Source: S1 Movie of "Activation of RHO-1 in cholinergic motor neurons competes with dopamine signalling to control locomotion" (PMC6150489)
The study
The authors work on adult C. elegans and test how the small GTPase RHO-1, expressed in an active form in cholinergic neurons, and dopamine signalling, including the dopamine transporter DAT-1, affect locomotion. They track single worms and measure body curvature at five points along the body.

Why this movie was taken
It is the wild-type (N2) reference for movies of other genotypes and treatments. One untreated worm is filmed in a single grey transmitted-light panel, with no fluorescent marker or colour code. The methods for tracking describe 1-day-old adults on low-peptone plates with a full lawn of OP50 bacteria, recorded singly for 5 min on Worm Tracker 2.0.4 after 30 min of acclimatization; that this clip comes from those recordings is likely but not stated. The tracker may re-centre the worm, so its position in the frame may not show distance travelled. The file has 723 frames. No clock or scale bar is printed; frame interval and scale are not given.

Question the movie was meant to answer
How does a wild-type adult move on the plate, and what shape does its body take as it moves?

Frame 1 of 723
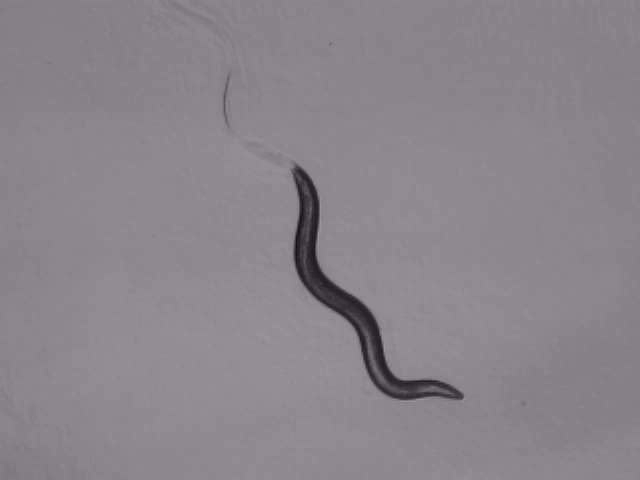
The system is the crawling circuit of an adult *C. elegans*, which lies on its side on the plate and bends in the dorsoventral plane. From other work, cholinergic motor neurons excite the body-wall muscle on one side while also driving GABAergic neurons that relax the opposite side. B-type cholinergic neurons drive forward crawling and A-type drive reversals. In forward crawling, stretch feedback helps pass each bend from head to tail, and the surface resists sideways slip, so the backward-travelling wave pushes the worm ahead. Dopamine, cleared by DAT-1, tunes this output and slows worms on food. The study alters RHO-1 in cholinergic neurons and dopamine signalling; this untreated worm sets the normal range of posture and movement.

Here the body holds a smooth series of about four alternating bends, as expected when dorsal and ventral muscles contract out of phase along its length. The paler, blunter end is probably the head, where the clear pharynx precedes the darker gut, and it sits beyond the sharpest bend. A curved track continues from the opposite end, the presumed tail, so the worm has probably been crawling forward. One frame cannot show wave direction or speed, so that awaits the next frames.

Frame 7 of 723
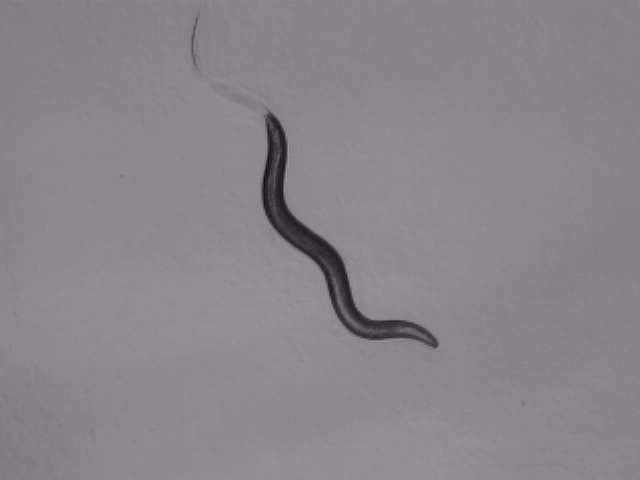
The worm is crawling forward. Measured against the track it left, both ends advance by only a few percent of a body length, with the leading end first into new ground and the other trailing its track. This supports the earlier head and tail assignment. Most of the shift across the field is the tracker re-centring.

The bends behind the head stay nearly fixed on the plate while the body slides through them, so along the worm each bend is travelling toward the tail. That fits B-type motor neurons activating muscle in sequence, with the agar and bacterial lawn resisting side-slip and turning the wave into thrust.

Meanwhile the head curls further, opposite to the strong bend just behind it. The head and neck muscles are probably starting the next half-wave, which sets the path the body will follow. It could still be a brief foraging swing; if it is a new wave, this curve should pass back along the neck.

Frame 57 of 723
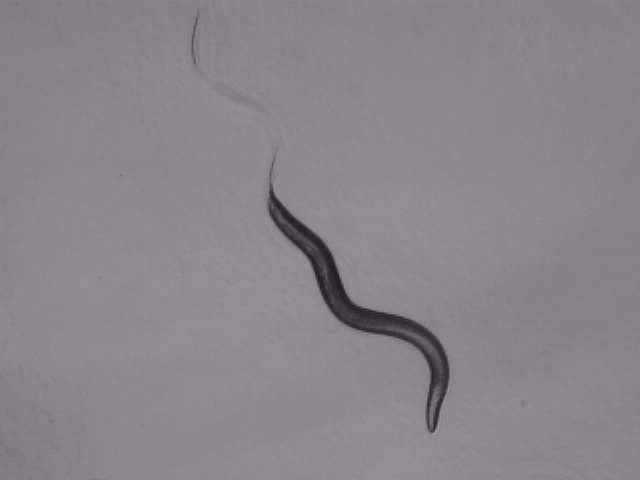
The wild-type worm keeps crawling forward and has turned its head curl into a full body wave. The field stayed still over this interval, so the advance is real: head and tail each move about a quarter of a body length along the same sinuous path, with no pause or reversal visible.

The curl at the nose has passed back into the neck as a broad, deep bend, so it was a new half-wave and not only a foraging swing. The strong bend once behind the head now lies near mid-body, while on the plate it has slipped back only slightly. Forward drive through the B-type motor neurons is therefore probably continuous, and the surface is converting most of the wave into thrust.

The nose also curls, relaxes and curls again while the neck bend deepens steadily. Head motor neurons probably add these quicker swings to the slower crawling rhythm. By the end the nose is straightening, perhaps beginning the opposite bend.

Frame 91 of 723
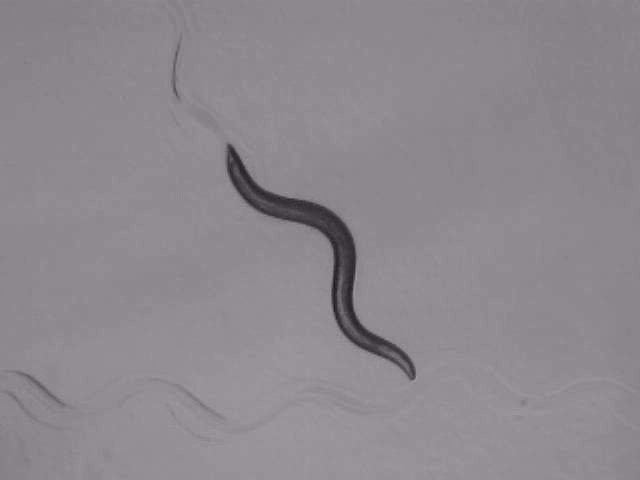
The wild-type worm speeds up and completes the next half-wave, confirming that the nose was starting the opposite bend. Measured against the plate, which corrects for re-centring, it again advances about a quarter of a body length, but in 34 frames instead of 50: its pace rises from about 4.5% to more than 7% of a body length per ten frames. The bending wave quickens with it, so B-type forward drive has probably risen, although without a clock a change in frame timing would look the same.

The nose swings across the worm's axis, and this turn grows into a new bend that now lies behind the head. Motor neurons on the two sides of the head and neck have probably exchanged activity, with GABAergic inhibition helping the previously contracted side relax.

The earlier deep neck bend has moved to near mid-body, yet on the plate it has slipped back only slightly, and there is no reversal or clear pause. Stretch feedback is probably still relaying each bend rearward, while the tail follows the path set by the head. By the end, the nose curls back again, either starting another half-wave or making a brief foraging swing. The head is nearing older sinuous tracks, but no response to them is evident.

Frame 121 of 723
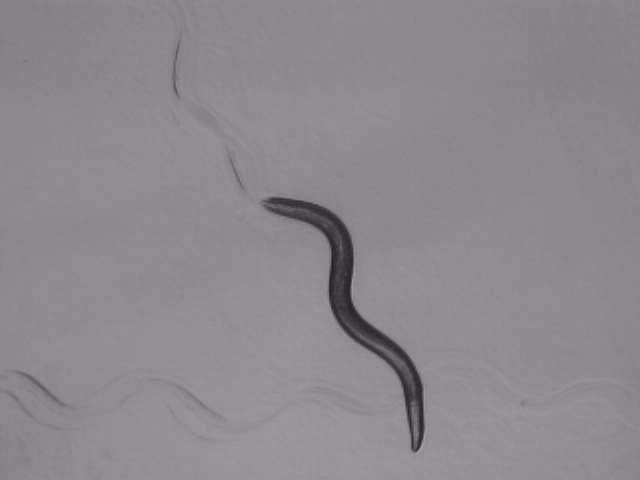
The nose curl at the end of the last interval was the start of another half-wave, not only a foraging swing. It persists and now forms a bend behind the head, while the nose straightens ahead of it. Along the body, the bend that was behind the head now lies near mid-body and the one ahead of the tail has moved closer to the tail tip, as expected if B-type motor neurons keep handing activity rearward.

The wild-type worm advances about a fifth of a body length over a stationary field, with no pause or reversal. The bends slip back only a little on the plate, and the tail leaves a fresh groove along the path the body had occupied, so thrust remains efficient.

Small side-to-side nose swings continue, probably from head motor neurons. The head, its pale pharyngeal region now clearly set off from the darker gut, crosses the older tracks without visible hesitation, giving no sign that they changed the motor program.

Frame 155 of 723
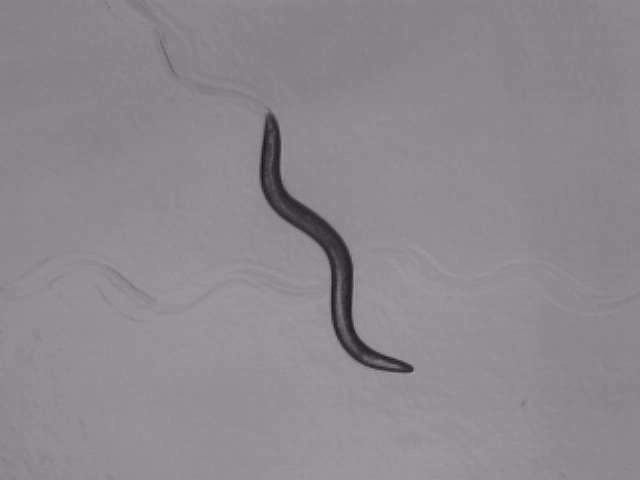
The wild-type worm runs another half-wave through its body: a new bend begins at the head as an older one leaves at the tail. The nose swings steadily to the side opposite the previous head bend, and the turn deepens into the neck. This probably reflects alternating activity in opposing head and neck motor neurons, with GABAergic input relaxing the side that had been contracted. The bend formerly behind the head now lies near mid-body, while the last bend has run out at the tail tip, so the tail has swung into line behind the next bend.

Measured against the old tracks to correct for re-centring, the worm advances about a quarter of a body length without a visible pause or reversal. The bends hardly slip on the plate, and the tail leaves a groove where the body lay. Sustained B-type drive and good traction probably explain this. The body now lies across the older tracks without any evident change in the rhythm.

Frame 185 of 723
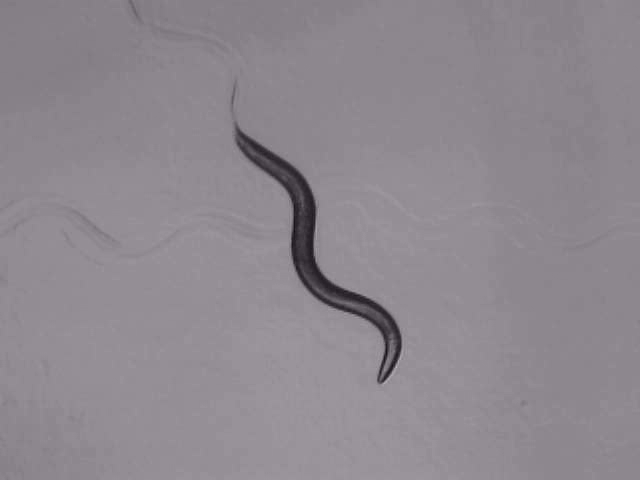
The wild-type worm has begun the next half-wave, on the opposite side from the last. The nose hooks across early in the interval, then this turn deepens steadily into a full bend behind the head. Activity has probably passed again between opposing head and neck motor neurons. At the other end, the last bend runs out through the tail, which straightens into line and leaves a curved groove where it had lain.

Corrected for re-centring, head and tail both advance a little over a fifth of a body length, with no visible pause or reversal. The mid-body bends stay almost fixed on the plate, so the surface is still turning the wave into thrust.

The neck has been switching sides about every 35 frames, but the depth of its bends varies more than their timing. The new neck bend is the deepest of the last three, roughly 40% more curved than the previous bend on the same side, while the bend between them on the other side was intermediate. Excitation and GABAergic relaxation therefore do not yet show a consistent bias to one side. This scatter is a useful reference for altered RHO-1 or dopamine signalling, although the movie measures neither directly.

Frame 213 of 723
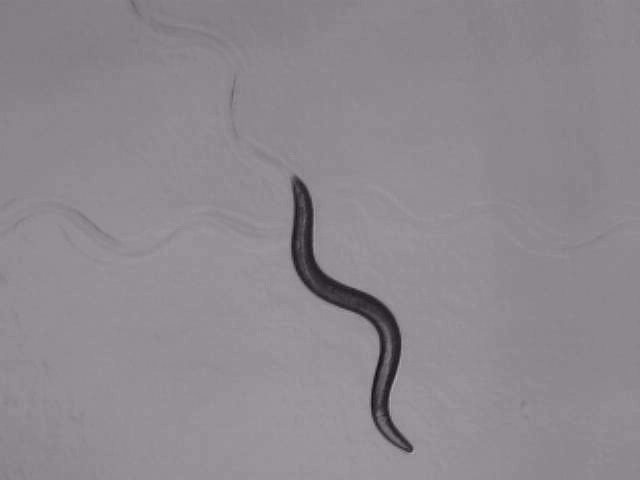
The wild-type worm reverses its head bend again and begins the next half-wave. The nose first uncurls until the head lies almost straight. Its tip then hooks across to the opposite side, and the bend spreads back through the pale pharyngeal region. Head motor neurons probably switch first. In other work, SMD and RMD cholinergic neurons drive head bending and GABAergic RME neurons limit its depth (SMD and RME: PMC4854516). The new bend is still shallower than the last one, probably because it is still developing.

The preceding bend now lies between the neck and mid-body, while its place on the plate changes little. At the other end, the oldest bend runs out through the tail, which swings into line and leaves a groove where it had lain. Head and tail both advance a little over a fifth of a body length over a stationary field, with no visible pause or reversal. At about 8% of a body length per ten frames, this is slightly faster than the preceding stretches.

The last four head reversals have come about 35 frames apart on average, so the head rhythm stays roughly regular while forward drive is strong.

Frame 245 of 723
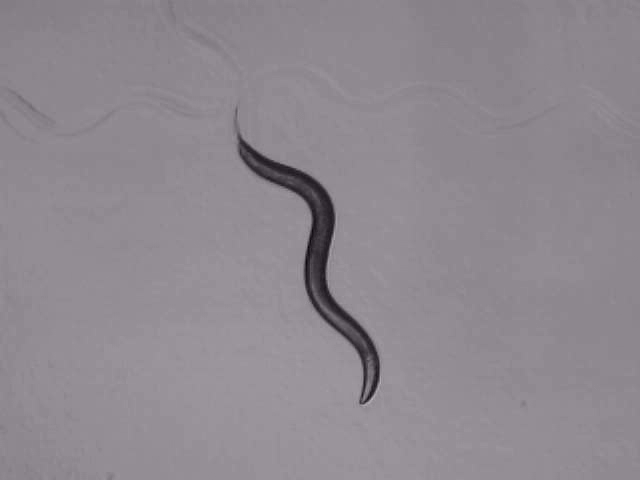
The wild-type worm finishes one head bend and starts the opposite one, so the half-wave still developing in the last frame did go on to form. As the nose holds its curl and then relaxes, the bend behind it deepens in the neck, becoming more sharply curved than the nose itself. The early nose curl is therefore best read as the leading part of the crawling bend. The nose then swings across, and by the end the head and neck curve the other way.

A quick foraging swing probably does appear later: the tip hooks sharply to the new side, nearly straightens within a few frames and curls again, while the neck bend behind it grows smoothly. Head motor neurons are probably adding these swings to the slower body wave.

The previous head bend now lies near mid-body but is almost fixed on the plate. The rearmost bend is running out through the tail, which leaves a fresh groove as it clears the older tracks. Corrected for re-centring, the worm advances about a fifth of a body length, with no visible pause or reversal. The fifth head reversal at similar spacing suggests that B-type forward drive and stretch coupling remain steady.

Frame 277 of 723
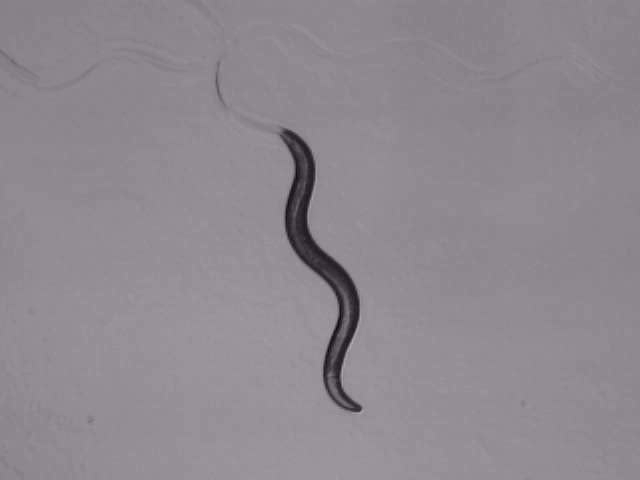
The wild-type worm makes its sixth head reversal in a row, a little over 30 frames after the last, so the forward-crawling rhythm holds steady. The head first carries its existing bend further, then the nose stops swinging and hooks to the opposite side. The new turn deepens across the pale pharyngeal region, as far back as the start of the darker gut. Head motor neurons have probably switched which neck muscles contract. The tip's sharp curl may include a foraging swing, so the next frames must show how much of it becomes a body bend.

The previous head bend has moved toward mid-body and the last tail bend has run out, consistent with B-type motor neurons relaying activity rearward. On the plate the bends slip back only a few percent of a body length. Corrected for re-centring, the body and tail advance a little over a fifth of a body length with no visible pause or reversal; the nose tip gains less because it hooks sideways. The tail pulls clear of its curved groove, so most of the wave still becomes thrust.

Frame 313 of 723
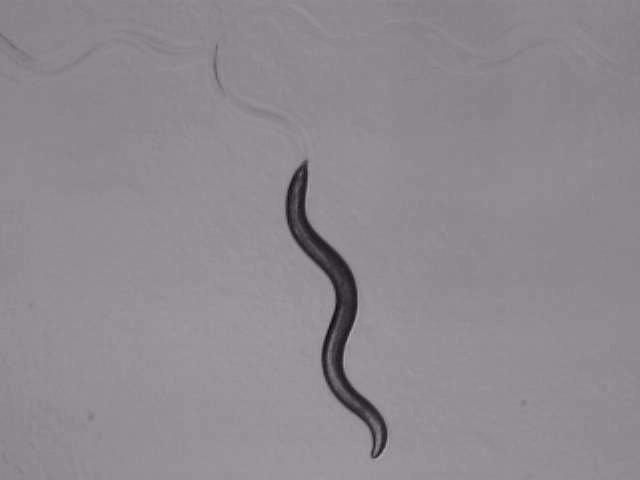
The wild-type worm slows markedly for the first time, while its head keeps bending. Corrected for re-centring early in the interval, the body advances roughly 14% of a body length in the first half but only about 4% in the second. It never backs up, so this is a slowdown within forward crawling, with slightly more movement again at the end.

The nose straightens from its earlier hook, then curls the opposite way while the tail barely advances. The head's continued movement shows that the animal, and not the playback, has slowed. Head motor neurons therefore probably remain active while B-type drive to the body weakens. In other work, dopamine slows worms on food, but that effect is sustained over minutes (PMC13401234); a brief spontaneous drop in drive fits this short dip better.

The previous nose hook did become the bend behind the head, though shallower, so its sharp tip was probably partly a foraging swing. That bend stays almost fixed on the plate, suggesting reduced drive and not lost traction.

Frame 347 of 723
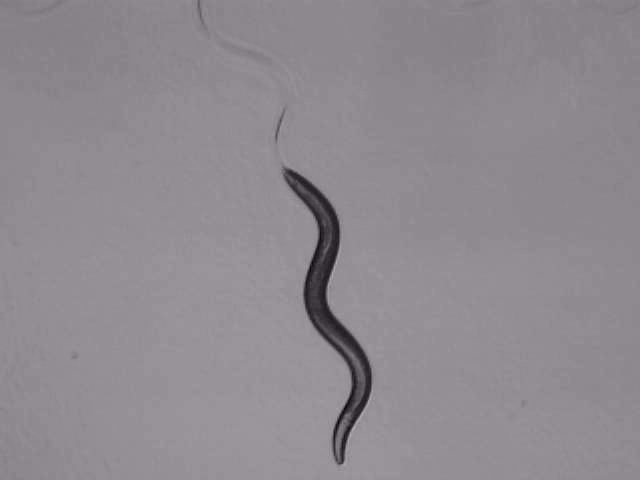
The wild-type worm regains most of its forward speed, so the slowdown was a brief dip in crawling and not a lasting change of state. The body is still slow for the first few frames, then settles at about 6% of a body length per ten frames, a little below the 7% of the earlier steady stretch, and holds that pace without reversing. Corrected for re-centring, head and tail each advance nearly a fifth of a body length. B-type drive has probably recovered. A transient dopamine effect remains possible, but the quick recovery gives no evidence of sustained slowing on food.

The nose curl that formed during the slowdown now deepens into a full bend behind the head, so it began a half-wave. The head kept to this side for nearly 50 frames, against about 35 before, so the dip stretched the head rhythm as well as slowing the body. The wave stayed intact: the mid-body bends lie almost fixed on the plate as the body slides through, and the tail clears a fresh curved groove. Late in the interval the nose stops swinging and turns back the other way, probably as head motor neurons start the next half-wave, though a foraging swing would look similar this early.

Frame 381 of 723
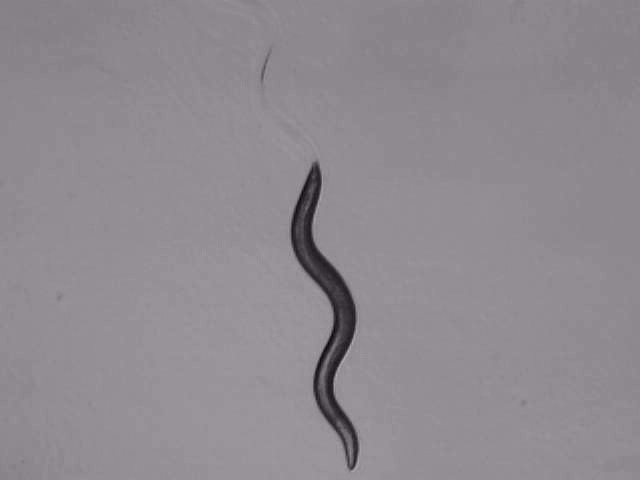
The wild-type worm completes another half-wave, which confirms that the late head turn in the last interval was more than a foraging swing. The nose first hooks across, then the curl broadens into a rounded bend behind the pharyngeal region. Head motor neurons probably start the turn, and B-type neurons with stretch feedback probably relay it along the neck. By the end the nose has swung back, about 35 frames after the previous reversal, so the rhythm has returned to its earlier spacing.

Corrected for re-centring, head and tail each advance about a fifth of a body length without reversing. Nearly three-fifths of that comes in the first half; the body then eases for about ten frames and picks up again before the end. This easing is milder and shorter than the earlier dip, and head and tail share it.

The mid-body bends slip back only about 2–3% of a body length or less, while the rearmost bend runs out at the tail and leaves its groove. Traction therefore remains good, and nothing suggests lasting slowing on food.

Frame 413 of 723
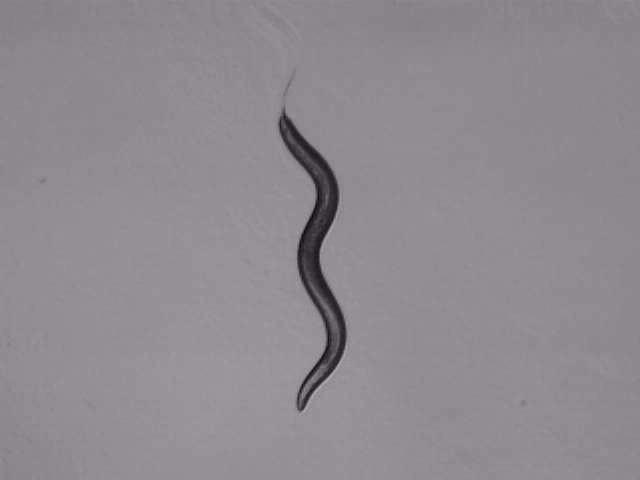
The wild-type worm builds the next half-wave on the opposite side, so the late nose swing in the last interval was its beginning. The nose hooks across by mid-interval, then eases while the bend behind it grows deeper and broader through the neck. Part of that hook was probably a brief foraging swing by head motor neurons, added to the slower bend that B-type neurons and stretch feedback probably relay rearward. By the end the very tip is turning back the other way, about 35 frames after the last reversal, though it is too early to call a new half-wave.

Corrected for re-centring, head and tail each advance a little under a fifth of a body length, with no reversal and no slowdown like the earlier dip. The large bends slip back by only about 3% of a body length or less, while the rearmost bend has nearly run out at the tail, which leaves a fresh groove. Traction and forward drive therefore look steady, and the easing in the last interval did not develop into lasting slowing.

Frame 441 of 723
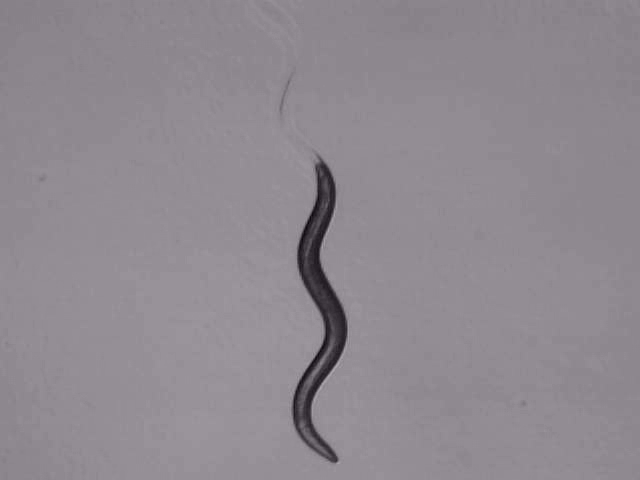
The wild-type worm turns the small nose-tip turn from the last interval into the next half-wave, so it was more than a foraging swing. The nose passes through straight, then swings steadily to the opposite side without a sharp hook. A rounded bend forms behind the pharyngeal region, while the head ahead of it is nearly straight by the end. Opposing neck muscles have probably traded activity, with GABAergic inhibition helping the previously contracted side relax. The next nose reversal is not yet visible.

Over a stationary field, head and tail each advance about 17% of a body length in 28 frames and never back up. That is about 6% per ten frames, as fast as the preceding interval or slightly faster, so forward drive has not weakened. The large bends slip by only about 1% of a body length as the body slides through them, and the rearmost one has run out at the tail, leaving a groove. Traction is therefore excellent, and the B-type neurons are probably driving the body steadily.

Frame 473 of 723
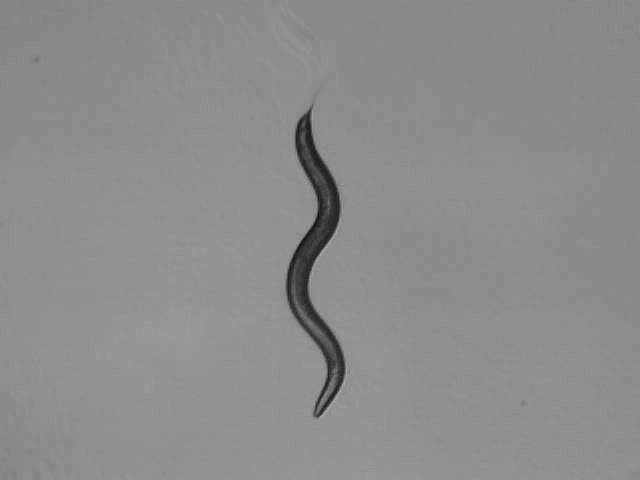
The wild-type worm makes the next head reversal and starts a half-wave on the opposite side. The nose crosses over early, nearly holds a partial bend around mid-interval, then curls further into a rounded bend around the pharyngeal region. Head motor neurons have probably switched which neck muscles contract. The preceding neck bend now lies near mid-body, while the rearmost bend runs out through the tail, consistent with rearward relay by B-type motor neurons and stretch feedback.

Corrected for re-centring, head and tail each advance about a fifth of a body length without backing up. The larger bends slip back only about 2–3% of a body length, so traction remains good.

Forward travel does not ease while the nose holds: front and rear keep sliding at about 7% of a body length per ten frames throughout the stretch when the field is still. The short hold is therefore local to the head, probably a foraging adjustment by head motor neurons, and gives no sign of a change in drive to the body.

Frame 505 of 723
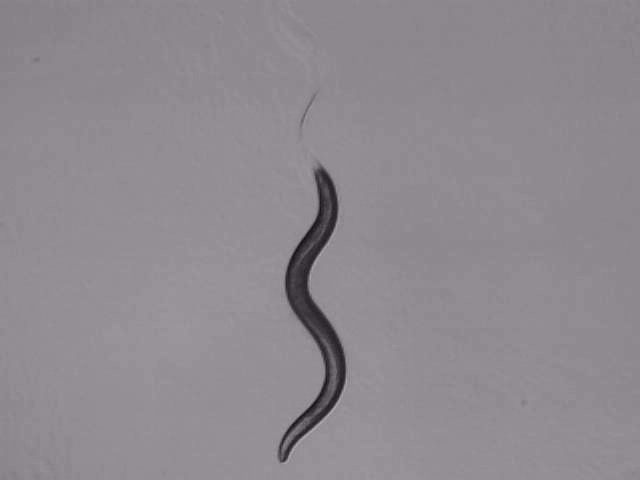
The wild-type worm draws out the half-wave begun in the last interval, then starts to turn its nose back the other way. The head keeps swinging to the same side, so the rounded bend behind the pharyngeal region becomes longer. The head then nearly straightens, and only at the very end does the nose tip turn to the opposite side, more than 50 frames after the last reversal, against about 35 in the preceding half-waves. Head motor neurons have probably begun to switch late, though a foraging swing is still possible.

Over a stationary field, head and tail each advance a little under a fifth of a body length without backing up. The three large bends barely move on the plate, so traction remains excellent. The oldest bend runs out through the tail, and the curved groove it leaves marks where the bend had lain.

Forward travel continues at nearly 6% of a body length per ten frames while the head waits. Unlike the earlier dip, this long head bend therefore comes with little loss of body speed. B-type forward drive is probably steady, with the worm laying down a longer bend.

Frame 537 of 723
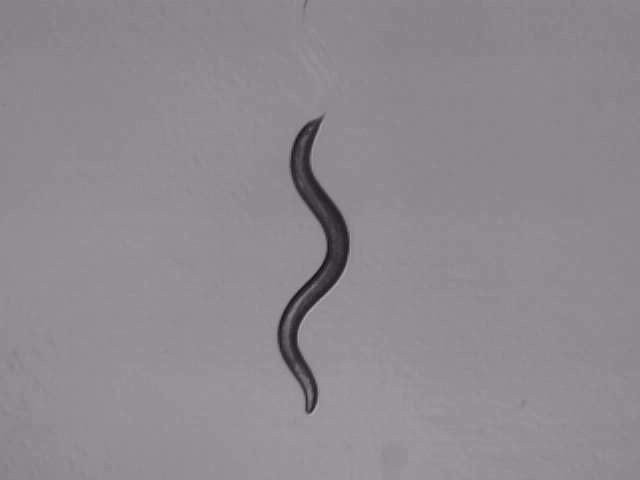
The wild-type worm turns the nose-tip turn seen at the end of the last interval into a full half-wave, so it was more than a foraging swing. The nose crosses to the opposite side and, as the worm slides forward, a rounded bend settles behind the pale pharyngeal region. At the very end the nose tip hooks back again, about 30 frames after the previous reversal. Opposing head motor neurons have probably switched once more, bringing the head back to its usual rhythm after the long half-wave before, though a foraging swing cannot yet be excluded.

Corrected for re-centring, head and tail each advance about a fifth of a body length without backing up. While the field is still, they slide at about 7% of a body length per ten frames, as fast as in the earlier steady stretch. The large bends stay almost fixed on the plate, while the oldest runs out through the tail, which swings into line and leaves a groove. B-type motor neurons and stretch feedback are probably still relaying activity rearward, with little thrust lost to slip.

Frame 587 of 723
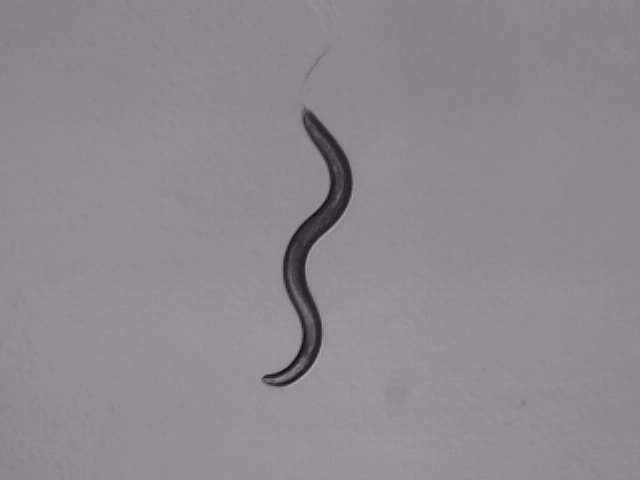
The wild-type worm slows markedly a second time, again without reversing. Corrected for re-centring, the tail advances about 13% of a body length in the first half, almost stops for about 17 frames, then picks up modestly. The total is about 17% over 50 frames, well below the earlier pace.

Repeated frames cannot fully explain this, because the nose relaxes from a sharp hook and then curls again while the tail hardly moves. Head motor neurons therefore probably keep making foraging swings as B-type drive to the body dips. Dopamine-dependent slowing on food or a brief spontaneous pause could look the same.

The late nose hook in the last interval did start a half-wave: a rounded bend now lies behind the pharyngeal region. The head has not switched sides since, so the roughly 30-frame rhythm is interrupted. The larger bends barely slip on the plate, which points to reduced drive and not lost traction.

